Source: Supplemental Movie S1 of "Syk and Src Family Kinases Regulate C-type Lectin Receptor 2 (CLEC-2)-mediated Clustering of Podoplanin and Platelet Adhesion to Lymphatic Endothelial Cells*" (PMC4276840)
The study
The authors examine how mouse platelets, through the receptor CLEC-2, interact with Podoplanin, a protein on lymphatic endothelial cells, and test what Src family and Syk kinases do in this interaction.

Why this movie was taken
It follows live platelets meeting Podoplanin that can move sideways in a membrane. Washed platelets from Lifeact-GFP mice (Lifeact-GFP labels actin filaments) settle on a glass-supported lipid bilayer carrying Dylight 594-labelled mPDPN-Fc, the mouse Podoplanin extracellular domain fused to Fc. Imaging is by TIRF microscopy, at 37 °C, so only signal close to the glass is seen. Left column: control platelet; right column: platelet with the Syk inhibitor PRT-060318 (PRT, 5 µM). Top row: Lifeact-GFP; bottom row: mPDPN-Fc; both shown in grey. The printed clock runs from 0 to 1435 s, about 5 s per frame. The scale bar is probably 2 µm, as in the matching figure.

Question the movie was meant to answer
How are Podoplanin in the bilayer and platelet actin distributed over time at the contact, and does inhibiting Syk make a difference?

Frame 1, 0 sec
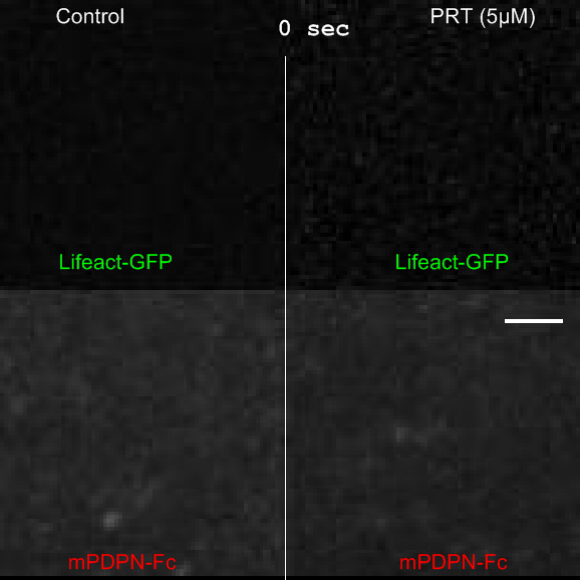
Platelets carry CLEC-2, a receptor whose short cytoplasmic tail bears a single YxxL motif (a hemITAM). From other work, Podoplanin binding brings CLEC-2 molecules together, Src family kinases and Syk drive tail phosphorylation, and Syk docks across two phosphorylated tails to signal onward to PLCγ2, calcium and actin assembly. Here a lipid bilayer stands in for the lymphatic endothelial membrane: its mPDPN-Fc can slide sideways, so a platelet could gather ligand under itself as well as bind it. Comparing control with PRT-treated platelets asks whether Syk activity is needed for that gathering, or only for how actin is organised above it, since receptor binding alone could also trap mobile ligand.

At this moment neither contact has formed. No actin-rich footprint appears in either Lifeact-GFP panel, so no platelet lies within the thin layer above the glass that TIRF illuminates; platelets may still be settling from above. Podoplanin is spread through both bilayers at a low, nearly even level, as expected for unbound, mobile ligand. The few faint spots, clearest in the control bilayer, exist without any platelet actin over them, so they are probably small ligand aggregates or bilayer defects, and form the baseline against which later clustering should be judged.

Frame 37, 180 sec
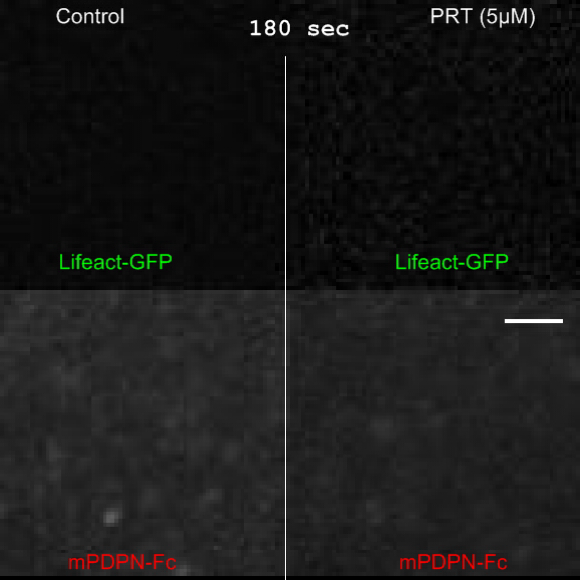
Neither platelet has made contact in these first three minutes: no Lifeact-GFP footprint appears in the control or the PRT-treated field, so CLEC-2 has not yet had a surface to engage here. Without a platelet, Podoplanin stays dispersed in both bilayers and does not cluster by itself over this time, which makes any later accumulation under a platelet easier to attribute to the cell.

The one distinct Podoplanin spot in the control bilayer holds its place and roughly its brightness throughout, which supports the earlier reading of an immobile aggregate or ligand stuck at a bilayer defect, since freely diffusing molecules would not remain there for minutes. It is not alone: averaged over 90 s, both bilayers show several much fainter spots, more of them in the control, and most recur at the same sites in the next 90 s. A small immobile fraction of ligand is therefore present before any platelet arrives, so a weak spot near a platelet later need not be ligand it gathered. The even level between the spots is what mobile ligand would give, though these frames cannot measure diffusion. The wait says nothing about Syk, because settling precedes any receptor signalling.

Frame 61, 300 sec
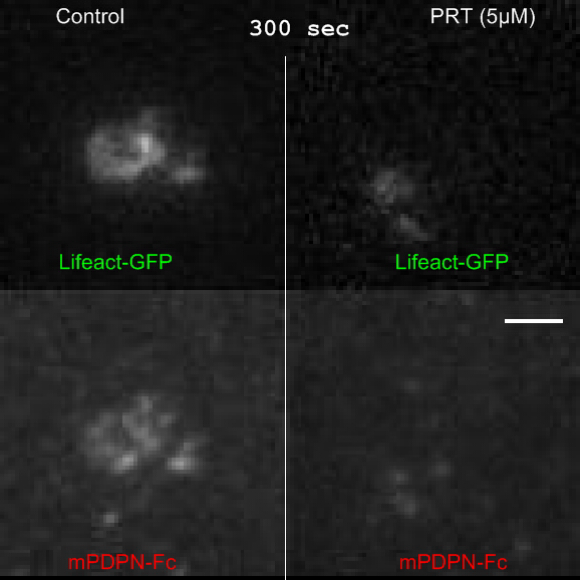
Both platelets make first contact between about 260 and 280 s, and the control platelet gathers mobile Podoplanin almost as soon as it touches. Its first thin Lifeact-GFP patches, by 270 s, already have faint mPDPN-Fc beneath them, and at 280 s the ligand forms discrete patches. By 300 s actin forms an uneven ring about 2.5 µm wide with a side patch, and Podoplanin has risen above the bilayer level in several clusters under both. CLEC-2 is probably trapping ligand that diffuses in, while the platelet presses down or spreads to add contact area.

The PRT-treated platelet touches but does not hold. Its diffuse actin patch at 280 s, with no clear Podoplanin beneath it (which argues against GFP bleed-through), shrinks to a small shifting spot at 285–290 s and is practically gone at 295 s. At 300 s it touches again about 2 µm away as two weaker patches, with faint Podoplanin spots close to both. Some ligand may therefore be captured despite Syk inhibition, but this platelet has not yet gathered enough to anchor it. With one young contact per condition, chance differences in landing could explain this gap as well as Syk.

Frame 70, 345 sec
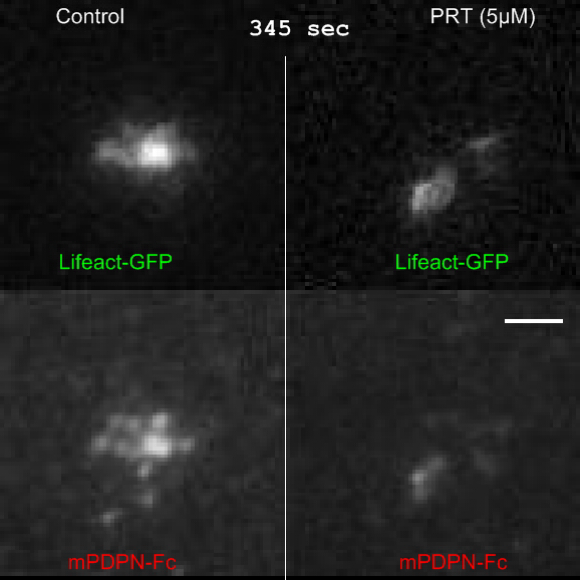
The control platelet reorganises its contact from a brief open ring into a dense actin focus. The ring has already broken into irregular patches by 305–310 s, and from 330 s Lifeact-GFP concentrates in one bright centre with thin, changing arms. Local actin assembly, contraction or closer apposition to the bilayer could each do this. Podoplanin stays in several discrete clusters, the brightest now under that focus, and their summed signal rises by about 70% over these 45 s, so capture is in full swing. New small clusters lie beyond the main actin footprint, perhaps gathered by thin protrusions or left behind as the edge withdrew.

The PRT-treated platelet again nearly loses its actin footprint, from 305 to 315 s, then regains it as an elongated patch with a thin extension by 330 s. A Podoplanin spot persists through the dip, probably holding the platelet where its first touch had failed, and by 345 s brighter ligand lies beneath the main patch, with faint streaks near the extension. This strengthens the case that CLEC-2 can capture ligand, and the platelet can extend, with Syk inhibited; accumulation is still weaker and patchier than in the control.

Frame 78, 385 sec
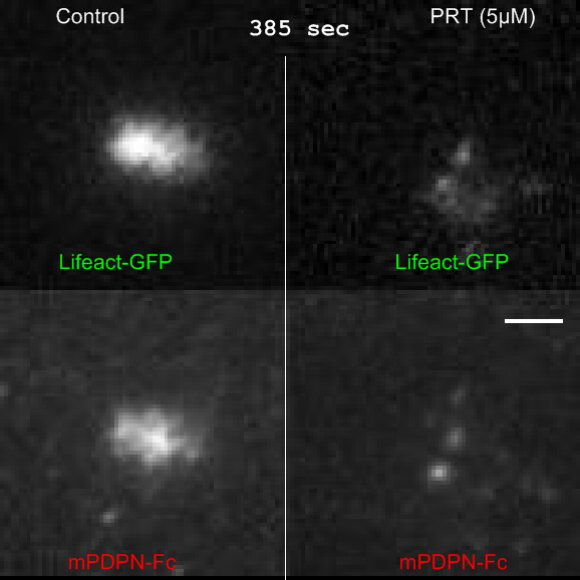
The control platelet draws its contact into one compact zone while it goes on capturing ligand. The side patch of actin is gone by about 365 s. After a brief broadening, Lifeact-GFP fills a dense, elongated patch by 370 s, and its peak shifts to the opposite end by 385 s. The separate Podoplanin clusters crowd together beneath it, perhaps as CLEC-2-bound ligand is carried inward by actin flow or contraction. Their summed signal also rises by about a third, so newly captured ligand helps to fill the gaps. The actin and Podoplanin peaks no longer coincide exactly, so local actin density does not simply mirror ligand density. Of the outlying clusters, one stays fixed without actin; it is the immobile spot present before landing, not ligand the platelet gathered.

The PRT-treated platelet keeps changing its dim, diffuse actin footprint around a Podoplanin spot that barely moves from 350 s. By 385 s two small ligand spots underlie two actin spots, while the remaining actin has little ligand beneath it. Its summed ligand hardly rises over these 40 s. Podoplanin is therefore retained and actin remodelled with Syk inhibited, but this platelet has not consolidated its contact, probably anchored at only a few points.

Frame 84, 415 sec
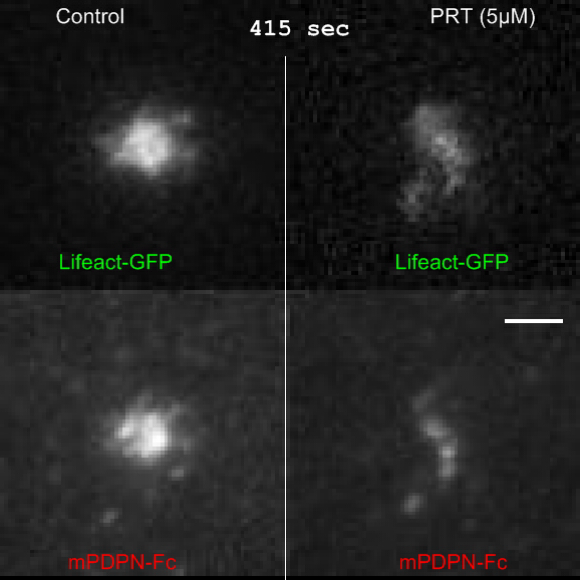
The control platelet keeps its contact compact while still probing around it. Thin actin arms reach out by 395 s, one with Podoplanin beneath it, then largely withdraw by 405 s. By 415 s a rounder Lifeact-GFP mass with short projections sits over similarly crowded Podoplanin clusters. The ligand clusters keep closing up, but their summed signal has stopped rising since about 385–400 s, only some two minutes after contact: the fast phase of gathering is over, perhaps because available CLEC-2 is occupied or capture is balanced by release. A small cluster just outside the main contact shows that the ligand is not strictly central.

The PRT-treated platelet remodels its actin faster than its ligand: Lifeact-GFP passes from a thin line to a branched patch, then a diffuse patch with a bright focus above a Podoplanin cluster. By 415 s, several clusters form a curved chain under elongated actin, and the summed ligand has risen clearly since 385 s. A separate ligand spot, present from 400 s, persists when its overlying actin fades at 410 s. Captured Podoplanin therefore does not need continuous dense actin above it, and Syk inhibition has not stopped its accumulation. What this platelet still lacks is compaction into one zone.

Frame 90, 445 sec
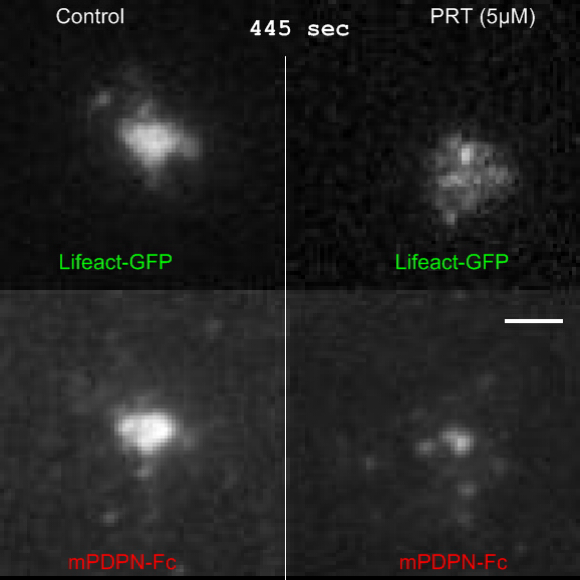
The control platelet keeps its contact anchored and crowds captured Podoplanin more tightly. Actin arms extend and withdraw around the stable core between 420 and 440 s, while the Podoplanin clusters close up into an almost continuous patch by 445 s. The ligand zone shrinks while its summed signal stays nearly level, so clusters are probably being pulled together more than filled in with new ligand, although the brightest points now reach the display limit and could hide a small gain. A new actin spot at 445 s lies apart from the core with no clear Podoplanin beneath it, so it may be a protrusion that has not yet captured any.

The PRT-treated platelet shortens its chain of Podoplanin clusters to one main focus by 435 s, with a few weak spots nearby. Summed ligand hardly falls as it does so, which favours drawing the clusters together over releasing them, and shows that some compaction is possible with Syk inhibited. Its actin shrinks over this focus, then broadens abruptly between 440 and 445 s into a speckled footprint, probably as the platelet body presses closer. Most of that footprint has little ligand beneath it, so contact area alone does not produce matching accumulation within seconds.

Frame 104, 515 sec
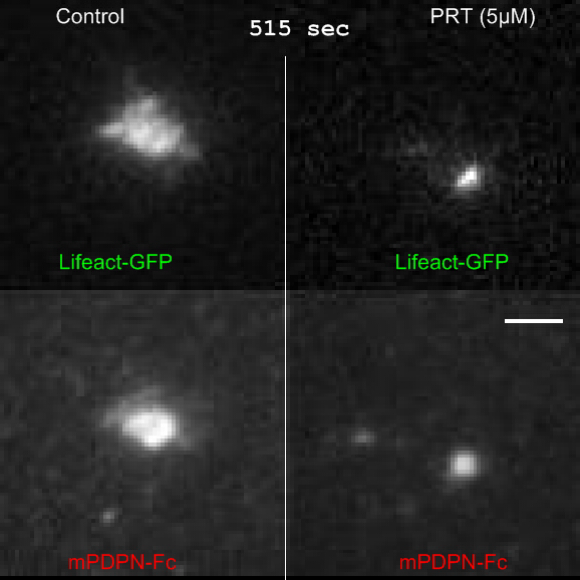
The control platelet holds a stable adhesive core while remodelling the actin around it. Its crowded Podoplanin patch stays put as actin arms extend and retract. The separate actin spot seen at 445 s gives way to a broad arm by 455 s, with faint Podoplanin beneath it; a similar faint skirt underlies the arms at 515 s. Protrusions may be capturing ligand, though much less densely than the core.

The PRT-treated platelet moves from broad, unstable contact to a single anchor. Its speckled footprint collapses within 5 s to one focus at 450 s, and the main ligand site shifts with it, about 1 µm by 450 s and 1.4 µm by 455 s. The intermediate position under the actin focus suggests that the platelet dragged its captured cluster along, although a weak neighbour could have grown as the old one faded. Actin then switches between a triangle, separate patches and a diffuse footprint, and collapses again between 505 and 515 s to one bright focus over Podoplanin, probably by retraction or by lifting of the platelet body. The ligand cluster becomes compact and round, about 0.8 µm across. Syk inhibition thus still permits dense local clustering, but this contact remains smaller and less stable.

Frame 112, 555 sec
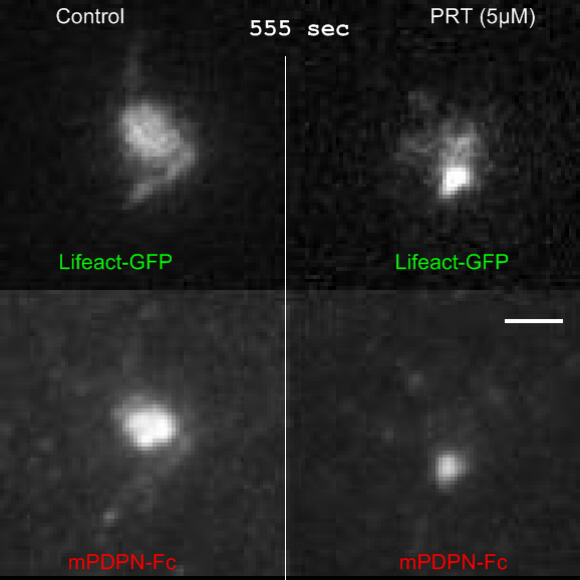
The control platelet keeps its adhesive core fixed while sending protrusions in new directions. As its earlier side arm withdraws, a thin actin extension grows on one side from about 530 s, and an arm on the other side lengthens into a hook by 550–555 s. Faint Podoplanin traces both, most clearly the hook, so protrusions probably bind ligand along their length. These traces stay far dimmer than the core, and no clear cluster is seen travelling inward.

The PRT-treated platelet also keeps probing, but more transiently: its branches and detached actin patches change within 5–10 s around one anchor. Actin there dims at 520 s and then brightens strongly, without a matching rise in Podoplanin. Together, the actin focus and ligand cluster shift by about 0.5 µm, suggesting that bound Podoplanin remains mechanically linked to the platelet despite Syk inhibition, although drift of the whole platelet could carry both. Weak ligand spots nearby come and go without building a second stable anchor.

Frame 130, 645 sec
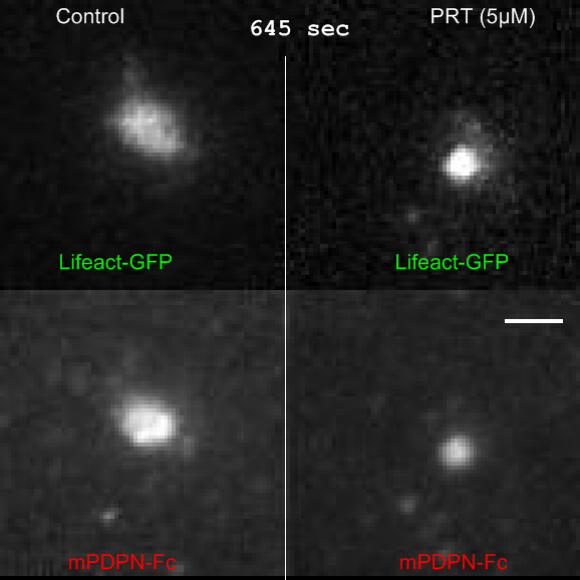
The control platelet withdraws its hooked arm within about 15–30 s, and the faint Podoplanin trace beneath it disappears too. That ligand was probably released to diffuse away or drawn into the core, but the core shows no matching growth. The ligand spot near the old hook tip remains without actin, as expected for the immobile aggregate. The core stays fixed under shorter, changing projections.

The PRT-treated platelet consolidates around its anchor. Actin there dims at 570 s, recovers, then rounds into one bright focus by 645 s as the diffuse skirt shrinks, probably by retraction or lifting of the platelet body. Actin focus and Podoplanin cluster again shift together by about 0.5 µm. A side arm at 600 s is followed by a separate actin spot, a thin strand from the focus at 630 s, and a weak spot again at 645 s. Podoplanin is concentrated there from about 605–610 s, far above the bilayer, so a protrusion may have made a small second attachment with Syk inhibited. The site lies within about 0.3 µm of a faint fixed ligand spot present before landing, however, so the arm may have engaged and enlarged an existing aggregate, not founded a new cluster.

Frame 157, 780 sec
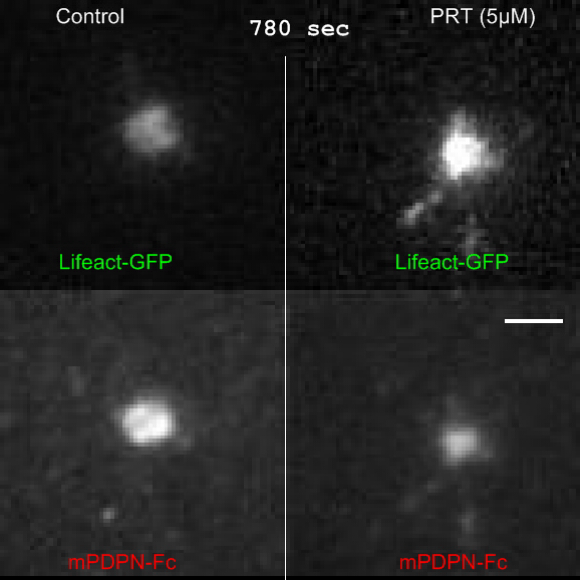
The control platelet settles into a quieter, more compact adhesion. It still extends and withdraws short arms and a broader skirt through about 735 s, then Lifeact-GFP contracts to a rounder, dimmer patch by 780 s, losing about a third of its signal in roughly 40 s. That is too abrupt for steady photobleaching, so the platelet has probably lost actin near the bilayer or lifted part of its surface. The crowded Podoplanin core loses only about a tenth of its signal and stays in place, so the gathered ligand does not need high actin density to stay clustered.

The PRT-treated platelet becomes more exploratory. It sends out a branched fan at 670 s, several arms at 710 s, then renewed arms by 760 s around an increasingly actin-rich anchor. Podoplanin forms weak spots or streaks along several arms, so Syk inhibition does not prevent protrusions from binding ligand. Two ligand spots lacking clear actin at 670 s may be residual attachments or ligand left behind; one is the second site I noted earlier, which fades and returns without growing. The anchor itself is growing: its Podoplanin spreads into a larger, less round shape and gains about a quarter in total without becoming brighter at its peak. New ligand is therefore being added to its area, and its density does not increase.

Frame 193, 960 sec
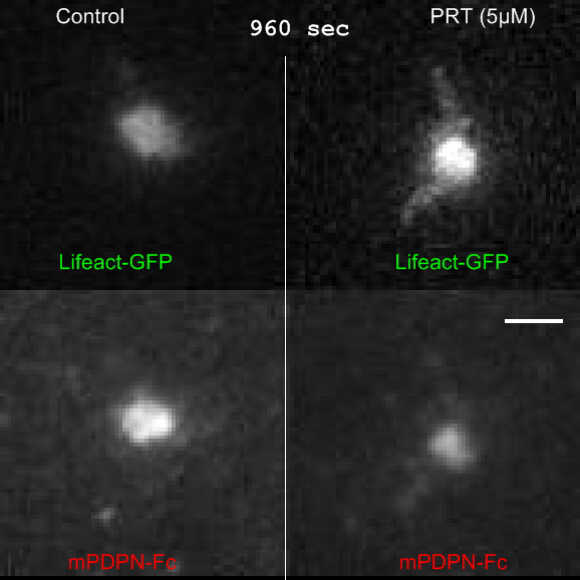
The control platelet maintains a mature, compact adhesion. Its crowded Podoplanin core barely changes over these three minutes. Lifeact-GFP above it shifts in outline, puts out short, faint projections, and partly recovers between about 840 and 930 s before falling back to its 780 s level by 960 s. Such a rise and fall cannot be photobleaching, so the amount of actin near the bilayer, or the closeness of the membrane, is still fluctuating over a settled ligand core.

The PRT-treated platelet keeps probing around one anchor. It mostly withdraws its arms by 810 s, sends one out again on the same side at 820 s and another on the opposite side by 840 s, has two prominent arms at 900 s and reaches out in two directions again at 960 s. Faint Podoplanin marks several arms, and a weak spot remains at 840 s where actin has gone, so protrusions still bind ligand and may leave some behind. None matures into a second anchor. The anchor, though, goes on growing: its Podoplanin gains another tenth or so in total, and actin above it about 15%. Slow capture thus continues with Syk inhibited, by lateral enlargement of one site; Syk activity may help turn brief contacts elsewhere into consolidated adhesion.

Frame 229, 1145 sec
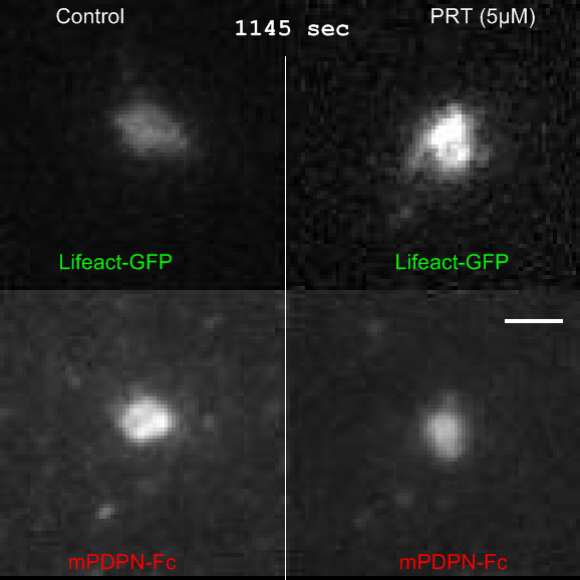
The PRT-treated platelet strengthens its single anchor while still probing from it. Its opposite arm and a brief fan of projections withdraw by 1020 s, but an arm keeps reappearing on the same side, fraying at 1050 s, lengthening again at 1115 s and leaving an isolated actin spot at 1145 s. Weak Podoplanin underlies that spot, so this side may retain a small attachment, though none has matured. Actin over the anchor broadens, and the Podoplanin cluster lengthens and gains about 15% in total, again by covering more area, with little rise in peak density. Capture therefore continues steadily with Syk inhibited. Actin and ligand again shift together by about 0.5 µm, consistent with a mechanical link, although field drift could account for part of it.

The control platelet holds its Podoplanin core in place, still the denser of the two though no longer much wider, and loses only about 5% of its signal. Lifeact-GFP above it falls by about a quarter from its 960 s level. Gradual actin loss or photobleaching could explain this, but ligand retention does not follow it.

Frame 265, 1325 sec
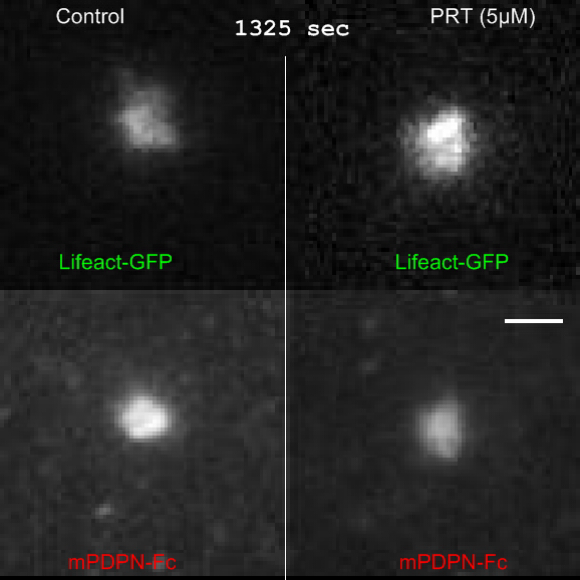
The PRT-treated platelet keeps its single anchor but still fails to turn its probing into a second one. By 1155 s a thin, continuous arm reaches the site of the isolated actin spot, which was therefore probably the tip of an arm whose middle lay above the TIRF layer. This arm is withdrawn by about 1190 s. Two arms extend on different sides by 1265 s, followed by a broad actin skirt around 1290 s, and both are largely withdrawn by 1320 s, just before new short projections appear. The weak Podoplanin beneath the earlier spot falls back to the faint level that site had before landing, so any small attachment there was probably released. The central Podoplanin cluster persists, changes shape and gains only about 5% in three minutes, so gathering is slowing.

The control platelet keeps its Podoplanin core bright and fixed while its actin becomes mobile again. After a low point near 1275 s, Lifeact-GFP recovers by about half, elongating by 1295 s and becoming lobed with a short extension by 1325 s. Photobleaching alone cannot explain that course, and this mature adhesion still remodels its actin without redistributing the ligand core.

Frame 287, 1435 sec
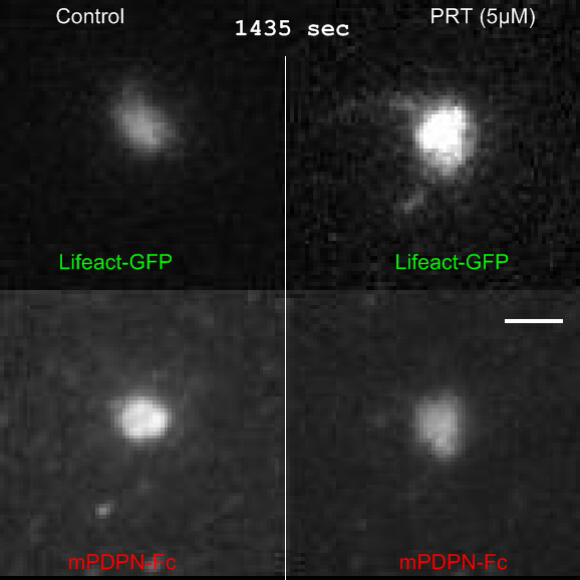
The PRT-treated platelet keeps an actin-rich single anchor while still probing from it. Lifeact-GFP there rises only slightly, by about 5%, as far as its display-limited centre allows one to judge, while two thin protrusions reach out on the same side of the cell. One appears as a detached segment until about 1375 s, is lost by 1400 s, joins the anchor as a continuous arm at 1410–1415 s and is partly detached again by 1435 s. This supports an arm whose middle lifts out of the TIRF layer. Neither protrusion gathers a distinct Podoplanin cluster. The central cluster still gains about 5% in total, so slow capture at the anchor has not quite stopped.

The control platelet shortens its actin patch into a dimmer oval by 1435 s over an almost unchanged Podoplanin core. Both adhesions end compact and similar in extent, near 1.8–2.0 µm² at half their peak. The control core remains denser, though its bilayer is brighter too. In this pair, Podoplanin capture and retention continue in the presence of the Syk inhibitor, but gathering is much slower and the early contact less stable. One platelet per condition cannot show that Syk causes those differences.

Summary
Platelet CLEC-2 binds Podoplanin that diffuses in the bilayer, and the contact traps this ligand in clusters beneath a changing actin network. Until about 260 s neither platelet has touched down and Podoplanin is dispersed, apart from a few faint immobile spots. Both touch by 280 s. The control platelet gathers several Podoplanin clusters at once, reorganises its actin from a brief ring at 300 s to a compact zone by 385 s, and crowds the clusters into a dense core by 445–515 s. Its total Podoplanin levels off by about 400 s and then falls by only about 15% to 1435 s, while Lifeact-GFP falls by about 40% from its early level, unevenly.

The Syk-inhibited platelet loses its first contact at 295 s, touches again elsewhere, holds scattered ligand spots (385 s) and forms one main anchor by 515 s. It keeps sending out arms that bind faint Podoplanin but build no second lasting cluster. Its anchor goes on growing: Podoplanin there doubles between 515 and 1435 s, mostly by spreading over about four times the area, and actin above it rises too. CLEC-2 binding to Podoplanin is inferred, as the receptor is not labelled.

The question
The movie answers this partly. Podoplanin, initially dispersed (0 s), becomes concentrated under both platelets in one central cluster (515, 960 and 1435 s), with actin above it and in transient arms. Podoplanin clustering and actin remodelling therefore proceed in the presence of the Syk inhibitor. What differs is pace and steadiness. The control completes its gathering in about two minutes; the inhibited platelet gathers slowly for the rest of the movie, reaching about three-quarters of the control's background-subtracted signal if both are displayed alike, and its early contact is lost and re-made. This fits flow experiments in which Syk inhibition did not prevent platelets binding lymphatic endothelium but made binding less stable (PMC4990172). In another movie of the study, a Syk R41A platelet also clusters Podoplanin, later than its control but then over a wider area. One platelet per condition still cannot exclude chance, display scaling may differ between columns, and the movie does not itself verify Syk inhibition.

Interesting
1. Podoplanin retention separates from actin density in the control, whose core persists as Lifeact-GFP dims (515 to 1435 s), including an abrupt loss of about a third between 735 and 775 s. In the inhibited platelet actin and ligand instead rise together. Receptor–ligand crosslinking, helped by the dimeric Fc, may hold the core. I am fairly confident of the separation, less of the cause. Adding latrunculin after clustering, and using monomeric Podoplanin, would test it.

2. The inhibited anchor travels about 1.6 µm between 515 and 1435 s, mostly before 1150 s, actin and ligand together. The control core shifts about 0.4 µm, much of it shared with the nearby immobile aggregate (about 0.3 µm), so probably drift. Syk may help fix the contact in place. Confidence is low, because the fixed spots in the inhibited field are too faint to measure drift well. Tracking many platelets against fixed beads would test it.

3. The inhibited platelet adds ligand to one anchor, while its arms repeatedly bind Podoplanin without maturing (960 s); its one lasting side spot lay near a faint aggregate present before landing. Syk signalling may stabilise new contacts, or the first anchor may act as a sink for free CLEC-2 and ligand. With soluble divalent and tetravalent ligands, Syk inhibition reduced clustering of CLEC-2 itself (PMC10082178), so receptor and ligand should be imaged together. I am confident of the probing and the growth, unsure of the reason. Labelling CLEC-2, measuring arm lifetimes and washing out the inhibitor, if it is reversible, could separate these.

